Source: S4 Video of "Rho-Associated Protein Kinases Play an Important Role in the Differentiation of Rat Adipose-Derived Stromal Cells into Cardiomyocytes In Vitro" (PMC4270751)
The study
The authors isolate stromal vascular cells from the subcutaneous fat of 18-day-old male Sprague Dawley rats, culture them in the semisolid methylcellulose medium MethoCult GF M3534, and ask whether they can become functional cardiomyocytes and what Rho-associated kinases (ROCKs) do in the process.

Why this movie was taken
It is a functional test of the cultured cells. Cells were loaded with fluo-3 AM (5 µmol/L, 30 min at 37°C), a calcium indicator (green, brighter when free intracellular calcium rises), washed in Tyrode's buffer and kept in DMEM for 10 min. Video was made with a Canon G10 digital camera through a Nikon TE 2000 fluorescence microscope. Single panel. The paper describes no red or orange marker for this recording, so the orange spots are unexplained. Culture day, frame interval and scale are not stated; no ROCK inhibitor or siRNA is mentioned for this movie. The file has 405 frames, of which about 270 are distinct.

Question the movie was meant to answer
Does fluo-3 fluorescence in these cells change over time, and if so, in which cells and with what pattern?

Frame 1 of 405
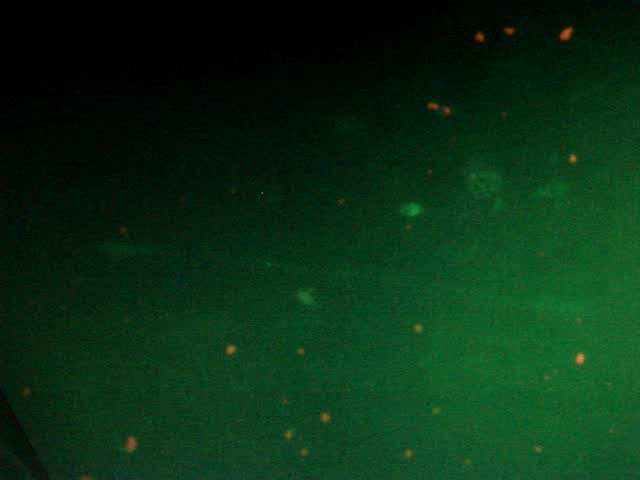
These are stromal vascular cells from rat fat, a mixed population probably including mesenchymal progenitors, endothelial and perivascular cells, cultured to test whether some become cardiomyocytes. In a working cardiomyocyte, each action potential opens L-type calcium channels; the entering calcium triggers ryanodine receptors to release much more from the sarcoplasmic reticulum, and SERCA and sodium-calcium exchange then clear it, giving brief, repeated, cell-wide transients. Undifferentiated stromal cells can also show calcium oscillations, usually slower and driven by IP3-receptor release, so rhythm and synchrony will matter more than flickering alone. Cellular esterases trap fluo-3 in the cytosol, where calcium binding brightens it.

At this moment most of the visible cells have weak signal, consistent with low resting calcium. Two compact cells stand out, while a larger rounded, mottled cell or cluster and several faint, elongated cells barely rise above the uneven background haze. The compact cells may hold more calcium, but being thicker or having taken up more dye would look the same, because fluo-3 is not ratiometric. The small spots of different emission have no described marker; they could be autofluorescent debris or dying cells, and cannot be read as calcium. One frame cannot show whether any cell is cycling; that needs each cell compared with itself over time.

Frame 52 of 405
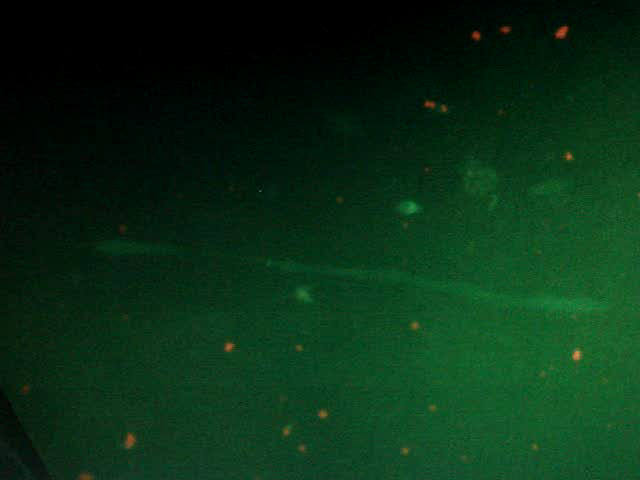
A long, thin cell, or several cells joined end to end, is raising its cytosolic calcium. Its fluo-3 signal was barely visible at the start, grew, weakened shortly before this frame, and is now strongest, tracing a continuous strand. The spindle-shaped cell beyond its dimmer end brightens at about the same time. The compact cells, mottled cell and background stay nearly steady, so lamp or exposure changes are unlikely causes, and the strand keeps its place among its neighbours apart from a slight drift of the whole field.

The rise and dip suggest repeated release and clearance of calcium, not steady dye loading. Shared timing could mean coupling through gap junctions or one cell with a dim middle. A myocyte-like cell would fit, but IP3-driven oscillation is still possible; the rhythm is not yet resolved. The first note's faint elongated patches now look partly like segments of this strand, and its compact bright cells show no cycling so far.

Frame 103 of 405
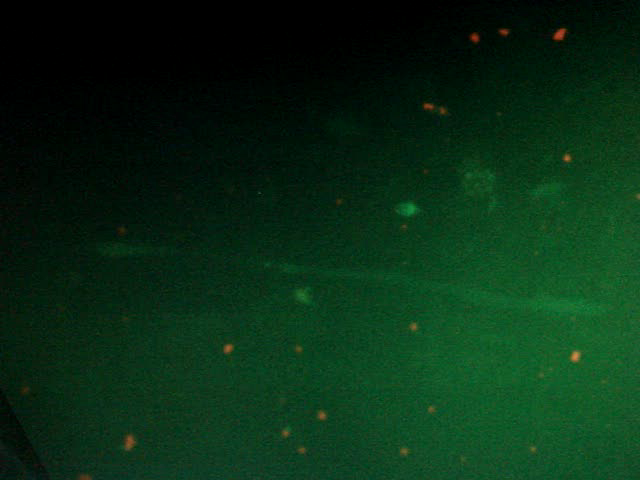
The long strand is cycling its cytosolic calcium. Since the last note its fluo-3 signal has fallen, partly recovered, fallen again and climbed to a clear peak near frame 96; by this frame it has lost more than half of that last rise. The spindle-shaped cell beyond its dimmer end broadly rises and falls with it, which strengthens the case for electrical coupling or for one continuous cell. The compact cells stay nearly constant, so bleaching or a flickering lamp does not explain the pattern.

A short elongated cell beside the mottled one also brightens, then fades. It stays raised while the strand dims, and is close to rest again by the strand's peak, so it seems to keep its own time, probably because it is not coupled to the strand. In this recording both signals change in shared steps about eight frames apart, so the rise and fall of a single transient cannot be timed.

Repeated release and reuptake along the whole strand fits spontaneous, pacemaker-like activity, with ryanodine-receptor release and SERCA clearance the likely machinery. IP3-driven oscillation remains possible, because without a time scale the rate is unknown, and the strand shows no clear shortening.

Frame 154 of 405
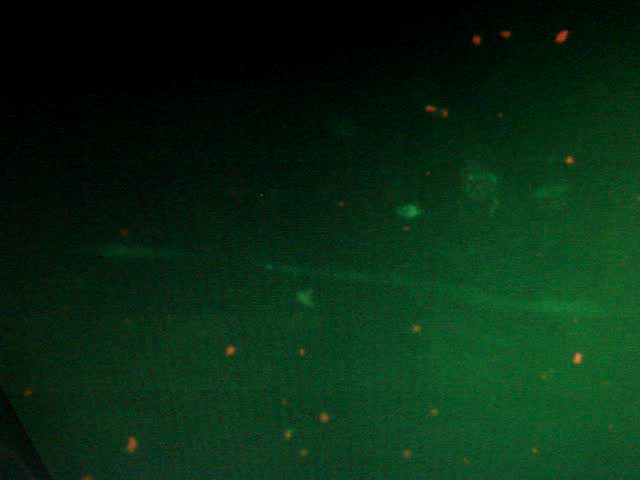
The strand keeps releasing and clearing calcium. Its fluo-3 signal rises to two clear peaks with a partial fall between them, then drops until most of its length is nearly lost in the background, and by this frame it has recovered by more than half. That deep trough suggests its pumps and exchangers can return calcium to near resting levels, which argues against injury or lasting overload. The two peaks lie about 16 frames apart, so if playback is near normal video speed a cycle lasts under a second. Undifferentiated human adipose mesenchymal cells oscillate far more slowly, about 128 s between peaks in one example [PMC4999807], so real-time playback would favour ryanodine-receptor and SERCA cycling; the unstated frame interval keeps this a guess.

The spindle-shaped cell changes in the same steps with no lag the recording can resolve, and the dim stretch joining it to the strand brightens faintly with them. Calcium therefore seems to rise along one continuous structure, either coupled cells end to end or a single long cell, like the multinucleated myotubes that rat stromal vascular cells can form by fusion [PMC5290532]. The compact cells stay steady. The short elongated cell stays near rest through both peaks, so it does not follow the strand. No shortening is evident.

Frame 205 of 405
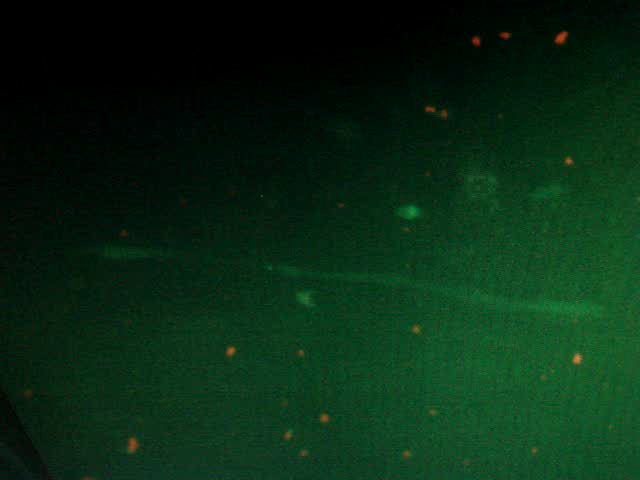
The strand is now cycling calcium repeatedly at closely spaced intervals. Its fluo-3 signal peaks three times, the last in this frame, about 17 frames apart with partial falls between. At ordinary video speed that would be a little under two cycles per second. Because faint signals refresh only about every eight frames, this high-low alternation is the fastest the recording can show, so its evenness is weak evidence for a regular rhythm and the true beat could be faster. Repeated cycling suggests spontaneous pacemaking, probably membrane depolarisation triggering sarcoplasmic reticulum release, followed by SERCA and exchanger clearance; without a true time scale or drug test, IP3 release is not excluded.

The spindle-shaped cell dims and brightens with the strand in the same steps, so the two still behave as coupled cells or one continuous cell. The short elongated cell beside the mottled one brightens as the strand dims, stays well above rest, though falling, through the strand's next peak, then fades. This repeats its earlier mismatch and adds to the case for independent timing. The compact cells remain steady, and the strand shows no clear shortening.

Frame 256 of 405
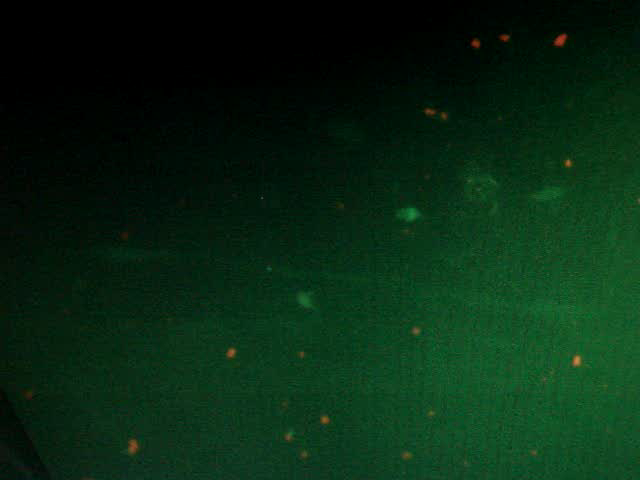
The strand makes one more calcium cycle and then falls into a longer trough. Its fluo-3 signal drops soon after the last note, climbs over about two samples to a peak near frame 231, then fades until most of its length merges with the background, staying low through this frame. The spindle-shaped cell again broadly rises and falls with it, so the case for coupling or one continuous cell holds.

The last two peaks lie about 26 frames apart, and no peak is seen in the next 25, so the closely spaced peaks before frame 205 were not a steady rhythm, although brief transients could fall between samples. Irregular firing would suit an immature pacemaker, perhaps with slow store refilling or failed depolarisations, but also IP3-driven oscillation.

The short elongated cell is dim around the strand's peak and brightens as the strand goes quiet. This further supports separate timing and, with the compact cells steady and still sharp, argues against lamp or focus changes.

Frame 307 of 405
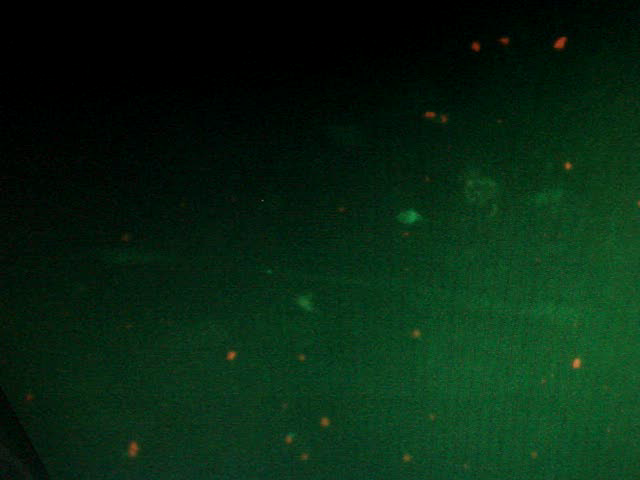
The strand stays close to resting calcium through this whole interval. Its fluo-3 signal remains a faint trace and no peak appears, so the pause has now lasted about 76 frames since the peak near frame 231, far longer than the earlier 17 to 26 frame spacing. Very brief transients could still fall between samples. The spindle-shaped cell also stays dim, as expected if it shares the strand's activity. One burst followed by a long silence does not look like a steady pacemaker; possible causes include failed depolarisation, slow store refilling, cooling or light stress. In fluo-3-loaded rat stromal vascular cells on gelatin, transients were irregular and faded under strong excitation light [PMC5290532], but nothing here tests that.

The short elongated cell beside the mottled one is active during this silence. Already raised at the start, it steps up again to its highest calcium around frames 268 to 274, then declines over about 25 frames to near its own resting level, much more slowly than the strand's steepest fall. Its release therefore does not need the strand, and slow clearance or IP3-driven release is plausible. The compact cells remain bright, so general bleaching is an unlikely cause.

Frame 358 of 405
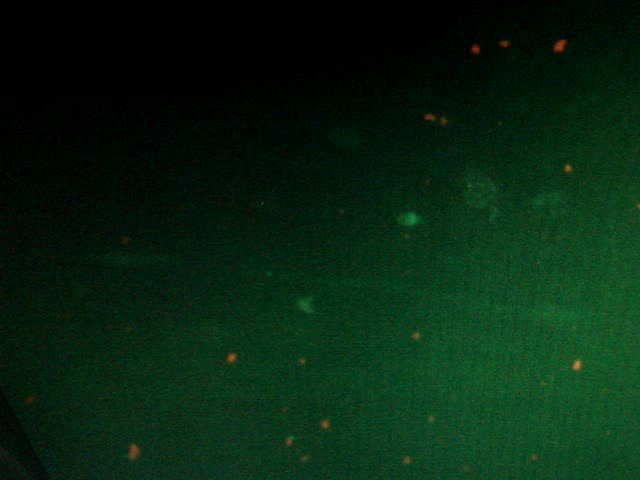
The strand stays near resting calcium, with no clear transient in any cell. Its fluo-3 trace is marginally easier to follow around frames 333 to 341, but that is no larger than frame-to-frame flicker, and the spindle-shaped cell stays dim with it. The pause now spans about 127 frames since the last clear peak, roughly four to six seconds if playback is near ordinary video speed. That is long beside the earlier cycles but short in absolute terms, so it could be a gap between bursts as easily as lasting rundown. A low, stable baseline fits pumps and exchangers still holding calcium down while the trigger, whether depolarisation or IP3, fails to fire.

The short elongated cell beside the mottled one has stopped declining and stays faintly visible, with no new rise, so it too is probably near rest. The compact cells remain bright, which argues against general dye loss.

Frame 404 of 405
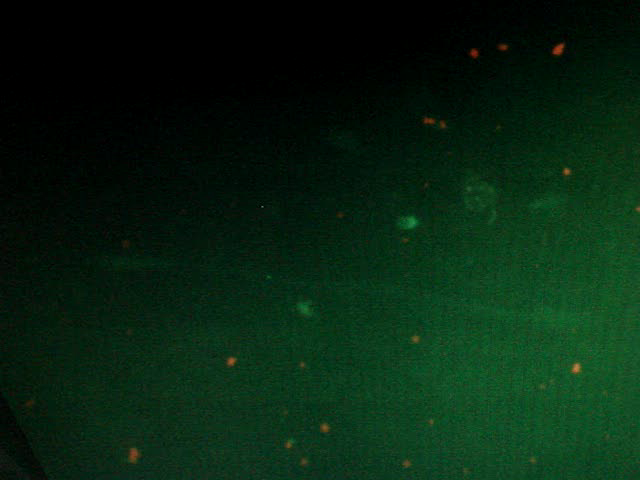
The strand ends the recording at rest. Its fluo-3 signal stays a faint trace, about as far above the haze as in the first frames, and the spindle-shaped cell beyond its end and the short elongated cell beside the mottled one change no more than frame-to-frame flicker. The compact cells keep their brightness while the haze slowly dims, so cellular dye loss is still an unlikely cause of the silence.

The pause now spans about 173 frames since the last clear peak, roughly six to seven seconds if playback is near ordinary speed, and the movie ends before showing whether firing resumes. The low baseline still suggests working calcium clearance with no effective trigger. Very brief transients could fall between samples, but cycling like the earlier burst would have been seen.

Overall, fluorescence does change over time, but only in some cells: the strand and spindle-shaped cell cycle together in one irregular burst, while the short elongated cell keeps slower, separate timing. This shows spontaneous calcium activity compatible with immature cardiomyocytes, but mouse adipose stromal cells grown in the same medium also give muscle cells with mixed cardiac and skeletal features [PMC4206990]. Without visible shortening, electrical recording or a drug test, the movie cannot settle the cell type or separate ryanodine-receptor from IP3-driven release.

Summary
Fluo-3 reports free cytosolic calcium, which rises when channels and internal stores release it and falls as pumps and exchangers clear it. In this stromal culture, one long strand, either a single thin cell or several joined end to end, began near rest and brightened in steps from frame 8. It then rose and fell repeatedly, with at least eight clear peaks between frames 50 and 232, spaced irregularly from about 16 to 41 frames, and a deep trough before frame 154. The spindle-shaped cell beyond its dimmer end followed in the same steps, and the dim stretch between them brightened faintly too, so the two are probably coupled or one cell. Both then stayed near rest for about 173 frames, to the end at frame 404. A short elongated cell beside the mottled one kept separate timing, with slower rises near frames 79, 179 and 246 to 274, the last during the strand's silence. Compact cells stayed fairly steady. True time is unknown because the frame interval is not stated.

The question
Yes, fluorescence changes over time, but only in some cells. The strand and spindle-shaped cell are faint at frame 1, bright at 52 and 205, and faint again at 307 and 404, while the compact cells remain bright. That contrast argues against lamp changes or general bleaching. The pattern is one irregular burst followed by silence, with separate, slower changes in the short elongated cell. The movie answers the question clearly for the presence and location of change, but only partly for pattern: faint signals refresh only about every eight frames, so transient shape, true beat rate and brief transients are lost. It does not establish cardiomyocyte identity. No shortening is evident, IP3-driven oscillation remains possible, and mouse adipose stromal cells in the same medium also form muscle cells with mixed cardiac and skeletal features [PMC4206990].

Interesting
The strand and spindle-shaped cell brighten and dim together, with a faint active bridge between them. This could mean gap-junction coupling or one long multinucleated cell, which rat stromal vascular cells can form by fusion [PMC5290532]; I am confident of the shared timing, not of its cause. Membrane, nuclear and connexin-43 staining, dye transfer and carbenoxolone could distinguish these.

The strand stops cycling after about frame 231 yet returns to about its starting baseline. Its trigger may have failed while clearance still worked, excitation light may have suppressed it, as reported for similar fluo-3-loaded cells [PMC5290532], or this may be a normal gap between bursts. The pause is clear, its cause a guess. Longer, timed recordings at 37°C with low light, then pacing, caffeine, ryanodine, nifedipine and IP3-receptor blockers, would test this.

The short elongated cell rises while the strand is dim or silent, misses many of its peaks and declines slowly. It may be a different cell type, or an uncoupled cell using slower release; I am fairly confident of its separate timing. Faster imaging followed by staining the same cell for cardiac troponin, skeletal and stromal markers would help.

